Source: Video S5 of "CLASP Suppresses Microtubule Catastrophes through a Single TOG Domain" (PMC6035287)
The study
The authors grow microtubules from purified tubulin with the end-binding protein EB3 and CLASP proteins or their fragments, film them by TIRF microscopy, and ask how CLASPs affect the growth and shortening of microtubule ends. Some experiments are repeated in cultured cells.

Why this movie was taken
It is a live-cell counterpart to the purified-protein experiments, made to see how growing microtubule ends behave inside a cell. It shows a small region of an MDA-MB-231 cell (human cell line) stably expressing EB3-GFP; no drug or knockdown is mentioned for this movie. EB3-GFP (white on black) marks the growing ends of microtubules, where it appears as elongated spots called comets; the rest of the microtubule is not separately labelled. Single panel, single channel. TIRF, streamed at one frame every 200 ms; the printed clock (min:s) runs from 00:00 to 00:23. Scale bar 2 µm.

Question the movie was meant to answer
How do the EB3-GFP signals at growing microtubule ends move and change over time in a living cell, and does this resemble what is seen with purified proteins?

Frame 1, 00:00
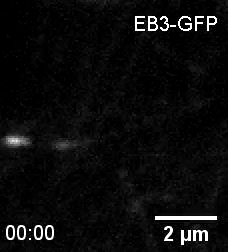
Each microtubule here is a hollow polymer of tubulin that grows by adding GTP-tubulin at its plus end. The GTP is hydrolysed soon after incorporation, so a growing end carries a short stabilising cap. EB proteins are known to bind this young lattice, exchanging rapidly, and to leave as it matures into GDP-lattice. An EB3-GFP comet therefore reports both that an end is growing and how much cap it has; a pausing or shortening end loses its comet, and the older lattice behind stays nearly dark. In other work, CLASPs suppress catastrophe, the switch to shortening, and promote rescue. This movie asks whether the cap of an end in an apparently unperturbed MDA-MB-231 cell stays steady or fluctuates as it grows, for comparison with purified proteins.

At the start, two microtubule ends near the coverslip are probably growing, one with a strong EB3 comet almost 1 µm long and another, about 1.5 µm away on nearly the same line, with a weaker one. The weaker comet tapers away from its neighbour, suggesting growth toward it, though one frame cannot prove direction. Its dimness could mean a smaller cap, or an end sitting higher in the TIRF field. Elsewhere only faint, diffuse signal appears, consistent with unbound EB3-GFP.

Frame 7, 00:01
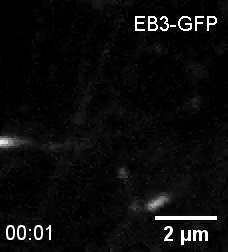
The microtubule ends are in different states. The strong-comet end keeps growing, advancing about 0.3–0.4 µm in roughly 1.2 s until its tip leaves the field. Its EB3 now trails off gradually behind it, as expected if the lattice matures with age and loses EB sites.

The weaker end advances in the same direction, supporting the direction inferred earlier, but its EB3 fades to a faint streak. Its cap may be shrinking as growth slows, or the end may be lifting out of the TIRF field; without labelled tubulin, shortening cannot be shown.

Near the lower side, another end gains EB3, going from a barely visible spot to an oblique comet about 0.8 µm long. The signal extends mainly down and left while its rear stays nearly in place, so this microtubule is probably growing that way, either descending toward the coverslip or rebuilding its cap after a pause or rescue. A fainter spot nearby brightens slightly but barely moves, so its growth state is unclear.

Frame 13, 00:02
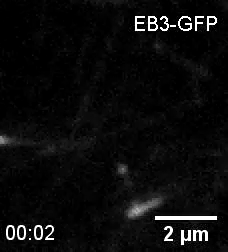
The lower microtubule is now clearly growing down and left. Its EB3 front advances about 0.7 µm in roughly 1.2 s while the rear moves only about 0.2 µm, so the comet stretches from about 0.9 to 1.3 µm. New EB-binding lattice is probably being added faster than older lattice matures, as expected when growth resumes or speeds up. The brightest EB3 shifts forward and the rear dims, fitting age-dependent loss of sites. The front absorbs a faint spot that lay ahead, so the growth rate may be overestimated.

The nearby spot hardly advances, though it flickers and ends slightly brighter, with a faint streak trailing from it toward the lower comet. It may be a paused or slow end, or one tilted away from the coverslip.

The strong-comet end has almost left the field. The weaker streak behind it no longer advances clearly, so it may be weak EB3 binding along lattice rather than a growing cap; similar faint lines elsewhere fit this.

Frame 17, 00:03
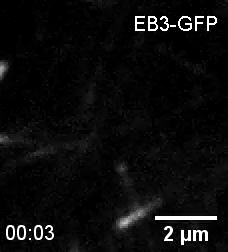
The lower microtubule is still growing, and its comet now shows cap assembly and cap ageing side by side. Over about 0.8 s its front advances roughly 0.4 µm, close to its earlier pace, now without an obvious spot ahead to merge with, so rapid growth no longer rests on that merger. The rear fades almost in place while the brightest EB3 moves to the front, stretching the comet to about 1.7 µm. This fits EB sites being lost as the lattice matures, rather than EB3 being carried along as a fixed body.

The nearby end still does not advance, and its spot dims. The faint streak behind it now reaches the lower comet, probably weak EB3 binding along its lattice. Its cap may be eroding during a pause, although tilting out of the TIRF field would look similar.

Another microtubule end enters from the left edge with a strong comet, probably growing up and right. The departing end leaves a dimming tail.

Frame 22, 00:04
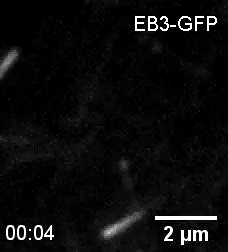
The lower microtubule has reached something close to a steady state, with its cap ageing at the back about as fast as it is built at the front. Over about 1 s its EB3 front advances roughly 0.6 µm, slightly faster than before, and the rear now moves by a similar distance, so the bright comet stays about 1.6 µm long. At this speed the end covers that length in about 3 s, which is probably the order of time its lattice stays rich in EB sites, though the visible limit depends on detection.

The end entering from the left edge advances about 0.5 µm, confirming growth up and right. The departed microtubule's tail fades in place, again fitting lattice maturation.

The nearby spot persists and shifts only about 0.1 µm. This weakens my suggestion of an eroding cap: its EB sites may be renewed by very slow growth, or this end may be growing steeply through the TIRF field.

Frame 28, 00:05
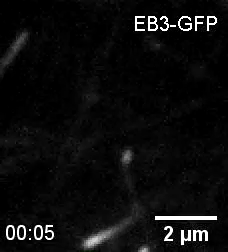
The nearly stalled microtubule end is probably starting to grow again. Its EB3 spot brightens first while barely moving, then advances about 0.3 µm away from the lower comet, becoming slightly elongated along its path. EB sites gained before clear movement would fit a cap being rebuilt by new tubulin. The faint streak lies directly behind this end, supporting its identity as the microtubule's older lattice. Descent toward the coverslip could also brighten the spot, but now has to be combined with lateral growth. There is no evidence of a preceding shortening phase, so this is not clearly a rescue.

The lower microtubule keeps growing at about 0.6 µm/s, with EB3 brightest near the front and a rear that fades gradually, where it meets or crosses the streak. The end at upper left advances about 0.7 µm but dims, so EB3 level and speed are not tightly matched here; it may be rising out of the TIRF field. Another EB3-rich end appears at the lower edge, direction unknown.

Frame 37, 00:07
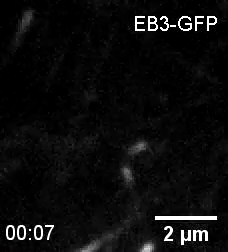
The microtubule end that had nearly stalled is now growing steadily. Its EB3 comet advances about 0.6 µm in roughly 1.6 s, lengthening and curving to the upper right. Meanwhile, a second EB3 accumulation forms about 0.8 µm behind the original spot, on the faint streak. It starts as a diffuse patch, brightens almost in place, then creeps about 0.2 µm forward, while the front comet keeps going and ends somewhat dimmer.

EB3 does not travel to this site from farther back, so new EB sites have probably arisen there. One possibility is that some protofilaments stalled while others elongated, leaving an incomplete tube whose lagging protofilaments now regrow behind the leading tip. A second microtubule growing along the first, or descending into the TIRF field there, could look the same.

The lower comet's front leaves the field and its rear fades. The upper-left end keeps growing while dimming. The end at the lower edge advances only slightly, probably up and right.

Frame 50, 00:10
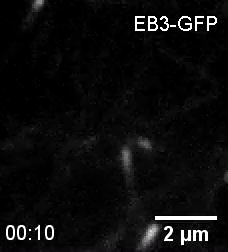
The bent microtubule now fits the incomplete-tube idea better: its leading tip has nearly stalled while growth behind it catches up. The leading EB3 patch advances only about 0.2 µm in roughly 2.5 s and turns from up-right to down-right. The rear accumulation becomes a true comet, brighter at its front with a fading tail, and advances about 0.6 µm. Faint EB3 links the two along the arc, so they probably share a structure. The arc's radius, near 0.4 µm, is tight for a complete microtubule and suits a few flexible leading protofilaments, with the laggards rebuilding the tube. With purified tubulin and an engineered kinesin-5, curled plus ends carried about 25% less tubulin than straight lattice, as if missing protofilaments (PMC7280784). A second microtubule following the first, bent by cellular forces, remains possible.

The end at the lower edge advances about 0.6 µm, confirming growth up and right. The upper-left end slows to about 0.15 µm/s as its comet shortens to a small EB3 spot, then brightens as it leaves, so its dimming was not a lasting loss of cap. Another EB3-positive structure appears at the right edge.

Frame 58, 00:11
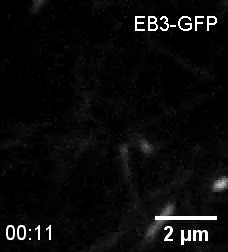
The bent microtubule has nearly stopped growing at both EB3 sites, so the catch-up I described has paused before completion. The rear comet moves no more than about 0.1 µm in roughly 1.6 s and fades to a thin streak, as expected if little new tubulin is being added while existing lattice matures. The leading patch also creeps only about 0.1 µm down-right, but keeps more EB3 and dims later, with a faint link along the arc. Different cap states on one damaged or incomplete end could explain this, but so could two microtubules; the incomplete-tube idea gains no new support. Loss of EB3 at the rear does not show shortening.

The lower-edge end has sped up to about 0.5 µm/s, roughly twice its previous average. Its comet lengthens and dims, probably because EB sites are spread over more lattice, although a slight rise in the TIRF field could contribute. The structure at the right edge is a growing end, advancing about 0.4 µm left and slightly down with a compact, strong comet.

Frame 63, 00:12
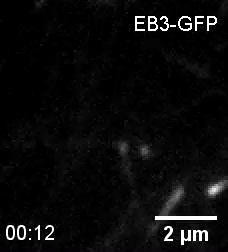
The rear EB3 site on the bent microtubule is regaining cap without yet growing clearly. After its signal fades further, EB3 returns as a compact spot at the tip of the old streak, which advances only about 0.1 µm over roughly 1 s. As in the earlier restart from a near-stall, this suggests new tubulin is rebuilding EB sites before elongation becomes obvious. The leading patch changes in step: it too dims, brightens again at about the same moment, and ends roughly as bright as it began, but more compact because its trailing EB3 and the link along the arc have faded. It settles about 0.15 µm farther down. A dip and recovery shared by both sites could come from a small change in height in the TIRF field, so the rebuilding is less certain than the rear spot alone suggests. Two sites moving through the field together would also fit one connected structure, although two microtubules side by side could do the same.

The lower-edge end still grows fast, about 0.55 µm/s, with a long, dim comet. The right-edge end advances only about 0.25 µm yet carries much brighter EB3, again showing that EB3 brightness does not simply track growth speed; different heights in the TIRF field may contribute.

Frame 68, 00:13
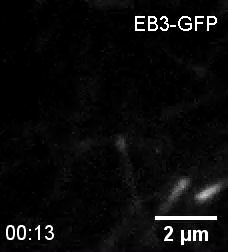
The leading EB3 site on the bent microtubule has lost its cap, while the rear site keeps its own. The leading spot dims almost in place and is essentially gone within about 0.8 s; the rear spot persists and advances about 0.15 µm, so growth there may be resuming slowly. If both belong to one microtubule, the few leading protofilaments have probably matured to GDP-lattice and may have broken up, leaving the lagging, more complete end to carry on. A second microtubule that stalled and lost its cap, or rose out of the TIRF field, would look similar, and disassembly itself is invisible here.

The lower-edge end slows to about 0.3 µm/s, and its tail fades faster than its front advances, so its comet shortens as expected when ageing outpaces growth. The right-edge end speeds up slightly to about 0.4 µm/s, its EB3 spreading over a longer, somewhat dimmer comet. The two ends now approach each other but have not met.

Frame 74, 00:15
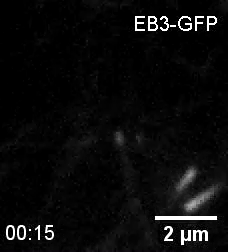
The bent microtubule has regained an EB3 site, so losing the leading cap was not the end of activity there. A spot appears about 0.6 µm to the right of the rear site, brightens almost in place, then dims. It lies along the former arc but behind the lost leading tip, so leading protofilaments may have shortened partway and begun rebuilding a cap. A partial rescue of this kind cannot be told from a second microtubule or an end descending into the TIRF field. The rear site keeps a compact cap and creeps forward about 0.15 µm over roughly 1.2 s.

The lower-edge end nearly pauses for about half a second, its comet shrinking to about 0.7 µm as older lattice matures, then grows at about 0.5–0.6 µm/s and its comet lengthens again. Its cap thus fluctuates with growth. The right-edge end grows steadily at about 0.4 µm/s with a lengthening, slightly dimmer comet. The two pass in opposite directions without visible deflection, giving no sign of mechanical contact.

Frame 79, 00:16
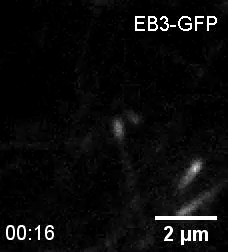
The rear site on the bent microtubule has moved from creeping to clear growth. It advances about 0.3 µm in 1 s, and its EB3 rises by about half and lengthens into a short comet as it speeds up. After the slow creep with a compact cap, cap size and growth therefore increase together here.

The second EB3 site dims for only about 0.2 s, then returns as a short oblique patch about 0.4 µm farther forward. It next shifts about 0.3 µm up and left, ending ahead of the rear site and still roughly 0.6 µm from it. The older lattice behind does not slide forward, so the site has moved relative to it. This could be a curved protofilament extension swinging toward the microtubule axis as lagging protofilaments rebuild the tube beneath it. The shortening I suggested earlier is therefore less certain: movement of the bend could also have relocated the spot. The brief gap in signal means a separate end remains possible.

The lower-edge end slows to about 0.3 µm/s while EB3 concentrates at its front, so slower growth does not mean less EB3 there. The right-edge end keeps advancing down and left, at least 0.3 µm, but dims, from either cap loss or a rise in the TIRF field.

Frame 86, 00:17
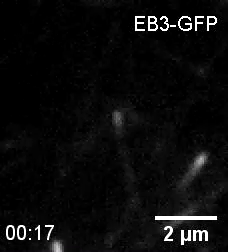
The rear site on the bent microtubule keeps growing as the second EB3 site, still joined to it by a faint arc, loses its cap. The rear front advances about 0.3 µm in roughly 1.4 s and draws level with the second site, which flickers nearly in place, brightens slightly and then almost disappears in the last 0.2 s. The arc of weak EB3 rising from the rear tip and bending over to the second site fits one connected structure: lagging protofilaments may have caught up with a curved extension that then broke up or was incorporated. However, the bright sites never merge, so a separate end losing its cap or leaving the TIRF field remains possible. The rear comet also dims, so catching up has not brought a larger cap.

The lower-edge end slows to about 0.2 µm/s, with EB3 still concentrated at its front and a dimming tail. EB3 on the right-edge microtubule fades along its tail as the lattice matures, but its dim front still advances down and left at about 0.35 µm/s, so this end is probably growing while rising in the TIRF field. Another EB3-rich end enters at the lower left, apparently growing upward.

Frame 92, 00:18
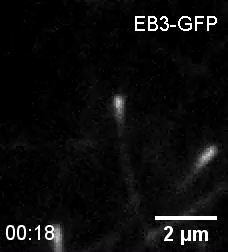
The bent microtubule now grows from a single, well-capped end. With the last trace of EB3 gone from the arc, the former rear site advances about 0.5 µm in roughly 1.2 s, nearly twice its previous average speed, and its EB3 brightens into a tapered comet about 1 µm long. The delayed cap growth updates my last note, in which catching up had brought none. If this was an incomplete tube, its lagging protofilaments have probably passed the break and now elongate together. The end continues almost straight rather than following the old arc, which fits a stiffer, more complete tube. Losing a separate neighbouring microtubule would look much the same.

The lower-edge end still grows at about 0.3 µm/s, but its comet shortens and brightens at the front while older lattice behind loses EB sites. The end at the lower left advances about 0.5 µm, confirming upward growth.

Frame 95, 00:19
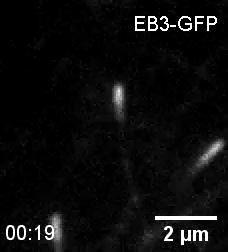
The formerly bent microtubule is now in fast, well-capped growth. Its EB3 front advances nearly 0.4 µm in about 0.6 s, or roughly 0.6 µm/s, somewhat faster than before. The rear moves only about 0.1–0.15 µm, so the comet stretches to about 1.2 µm. New EB sites are probably being added faster than older lattice matures. The path stays straight and no second EB3 site returns, as expected if lagging protofilaments have completed the tube, although loss of a separate neighbour still fits. Weak EB3 continues along the lattice behind.

The lower-edge end speeds up from about 0.3 to 0.5 µm/s. Its comet lengthens to about 1.4 µm and its EB3 becomes more even, as in its earlier fast phase, so its cap again appears to track growth. The lower-left end also advances at about 0.6 µm/s. These speeds, near 30–36 µm/min, are well above typical growth of purified tubulin with EB3 in other work, probably reflecting additional cellular growth-promoting factors.

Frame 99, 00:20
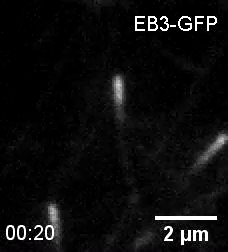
The formerly bent microtubule keeps growing straight but more slowly, and its cap does not shrink with the speed. Its EB3 front advances about 0.3 µm in roughly 0.8 s, or about 0.4 µm/s compared with 0.6 before. The bright part of its comet stays about 1 µm long, the fainter tail behind it lengthens by about 0.3 µm because the rear fades almost in place, and peak EB3 falls by less than a tenth. The comet therefore probably still carries lattice added during the fast phase. In HT1080 cells, EB3 decoration lasts about 2 s and comet length correlates with growth in the preceding interval (PMC8606533), which fits. No second site returns, so nothing suggests the end is close to catastrophe or has become incomplete again.

The lower-left end also slows somewhat, to about 0.4 µm/s. It turns slightly leftward as EB3 concentrates near its front. The lower-edge end's tip reaches the field boundary, so its speed can no longer be judged, although its tail continues to fade. The diffuse, elongating EB3 patch near the lower edge is the dim front of the right-edge microtubule, which has continued along its earlier line and still advances at about 0.35 µm/s.

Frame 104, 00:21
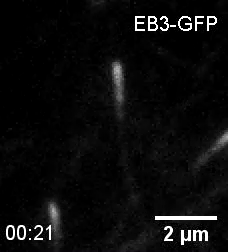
The formerly bent microtubule has sped up slightly, and its cap has grown with it. Its EB3 front advances about 0.45 µm in roughly 1 s, compared with 0.4 µm/s before, while the rear barely moves, so the bright comet stretches from about 1.0 to 1.3 µm and dims slightly. New EB sites are probably being added faster than older lattice loses them. The short slowdown was therefore a fluctuation within continued growth, and the single straight comet gives no sign of a renewed incomplete end.

The lower-left microtubule behaves differently: its end nearly pauses, advancing less than 0.1 µm, while its tail dims and its front stays EB3-rich. A cap that takes seconds to mature could outlast such a pause, or slow tubulin exchange could renew it; nothing shows catastrophe. With purified tubulin, sudden tubulin removal stops growth, yet ends last about 7 s on average before catastrophe (PMC4829430).

The departing lower-edge microtubule's tail keeps fading almost in place. The right-edge microtubule's dim front reaches the lower boundary and its EB3 thins to a faint streak, as expected when a growing end leaves and the lattice behind it ages.

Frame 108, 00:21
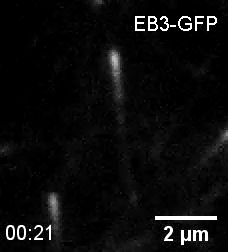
The formerly bent microtubule keeps growing at nearly its recent rate, but the cap it built earlier is now ageing. Its EB3 front advances about 0.3–0.35 µm in 0.8 s, roughly 0.4 µm/s, and veers slightly left. EB3 concentrates in the first 0.7 µm, while the lattice behind dims almost in place. At recent speeds, that dimming lattice was added about 2–3 s ago, so comet shape probably reflects past as well as present growth. This qualifies my last note, in which the cap appeared to follow speed directly. A small, faint EB3 patch stays fixed about 2 µm behind the tip, suggesting that sites disappear unevenly.

The lower-left microtubule leaves its near-pause gradually, advancing about 0.25–0.3 µm with a strong cap throughout, which fits a temporary slowdown without catastrophe.

The tail of the departed lower-edge microtubule fades further. EB3 brightens at the upper edge, possibly another end, but its direction is unclear.

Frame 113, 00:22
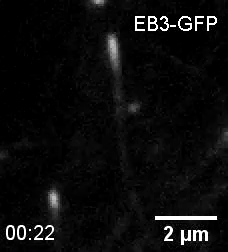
The nearby EB3 site I thought had been lost may have returned, beside the formerly bent microtubule. A new spot appears about 0.5 µm to the side of that microtubule and 2.4 µm behind its tip, brightens over about 0.4 s, and shifts 0.15–0.2 µm toward the lattice. It lies about 0.3–0.4 µm from where the second site faded about 5 s earlier, on the same side of the lattice. The main lattice passes by without a break, so this may be a separate stalled end regaining a cap. That weakens my claim that the tube was completed, though a different end descending into the TIRF field could look the same.

The formerly bent microtubule speeds up slightly, to about 0.5 µm/s, while its bright comet lengthens only a little, staying near 1 µm, and older lattice behind it fades.

The lower-left microtubule slows again, to about 0.15 µm/s. Its tail matures away, but its front stays EB3-rich, so the cap shortens without being lost, as in its earlier pause. EB3 at the upper edge strengthens without a clear direction.

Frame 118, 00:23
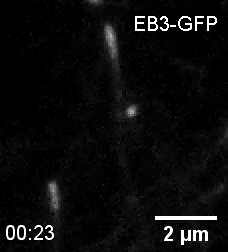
The EB3 site beside the formerly bent microtubule now holds a lasting cap, as expected if tubulin is again being added there. Its spot brightens mainly in the first 0.2 s, then stays strong and compact while shifting only about 0.15 µm down and toward the lattice. It moves away from the main tip's direction of travel and the main lattice looks continuous, so a separate end growing slowly, or steeply toward the coverslip, seems likelier. A protofilament extension left on the lattice cannot be excluded.

The main microtubule slows to about 0.3 µm/s. Its comet stays near 1.1 µm but dims, so its cap length holds through the slowdown. The lower-left end advances about 0.2 µm, its EB3 spreading forward as the comet lengthens. EB3 at the upper edge is leaving the field.

Overall, caps fluctuate without tracking speed exactly. The earlier split EB3 signals may correspond to incomplete ends in purified systems, but EB3 alone cannot prove this or show CLASP's role.

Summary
Microtubules grow by adding GTP-tubulin at their plus end, and EB3 binds the young lattice until it matures, so each comet reports a growing end and its cap. In this MDA-MB-231 cell, several ends grew at about 0.2–0.7 µm/s with pauses. Their EB3 tails faded almost in place, as expected if sites are lost with age. From 00:02 to 00:05 the lower microtubule built a comet about 1.6 µm long.

Its neighbour, nearly stalled until about 00:04, regained EB3 and grew from 00:05. By 00:07 it curved while a second EB3 site formed about 0.8 µm behind. The rear site advanced by 00:10, both nearly stopped by 00:11, and the leading site lost EB3 by 00:13. A second site, joined to the rear one by a faint arc at 00:16–00:17, flickered beside it from 00:14 to 00:17. From 00:18 a single straight comet grew, reaching about 0.6 µm/s at 00:19. At 00:22–00:23 a compact EB3 spot appeared beside its lattice. No end could be shown to shorten.

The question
The movie answers this partly. It shows clearly that EB3 signals move with growing ends but also stretch, shrink, dim, fade and reappear (00:02–00:05 for the lower microtubule, 00:12–00:15 and 00:19–00:23 for others). The most informative event is the split signal at 00:07–00:17: EB3 appears behind a curved leading tip, a rear comet advances, and one straight comet remains. It resembles the study's companion movie of purified microtubules with CLASP2α and EB3, where an EB3-positive leading tip bends off the axis beyond a dim stretch and the lagging end catches up, over about 3 minutes rather than about 10 s. CLASPs are known to stabilise ends with lagging protofilaments and promote their completion (PMC7280784). The resemblance is therefore good in form, but tubulin is unlabelled here, the bright sites never visibly merge, and the spot at 00:22–00:23 keeps a second microtubule possible. The movie cannot show CLASP's role.

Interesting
First, EB3 rose before clear elongation at 00:04–00:05, and a compact cap crept slowly from 00:12 until faster growth at 00:16. A cap may be rebuilt before net growth becomes obvious. I am moderately sure of the first order but less sure of the cause, because descent in the TIRF field also brightens EB3, and at 00:12 both EB3 sites brightened together. Labelling tubulin and adding a height reference, such as paired TIRF and widefield imaging, would test this.

Second, the compact EB3 spot at 00:22–00:23 lies about 0.3 µm from where the second site faded around 00:17. It could be a stalled neighbouring end regaining a cap, or a protofilament remnant on the lattice. I have low confidence in either. Super-resolution tubulin imaging, or correlative electron tomography fixed at this moment, could distinguish them.

Third, the lower-left end kept most of its EB3 through a near-pause of about 1 s at 00:20–00:21, dimming by roughly a quarter, and the formerly bent end kept its comet length as it slowed at 00:20. Cap length therefore seems to reflect the last few seconds of growth, as reported for EB3 comets in HT1080 cells (PMC8606533). I am fairly sure of the persistence, from two ends only. Tracking many ends with labelled tubulin, with and without CLASP depletion, would test whether CLASPs help preserve it.

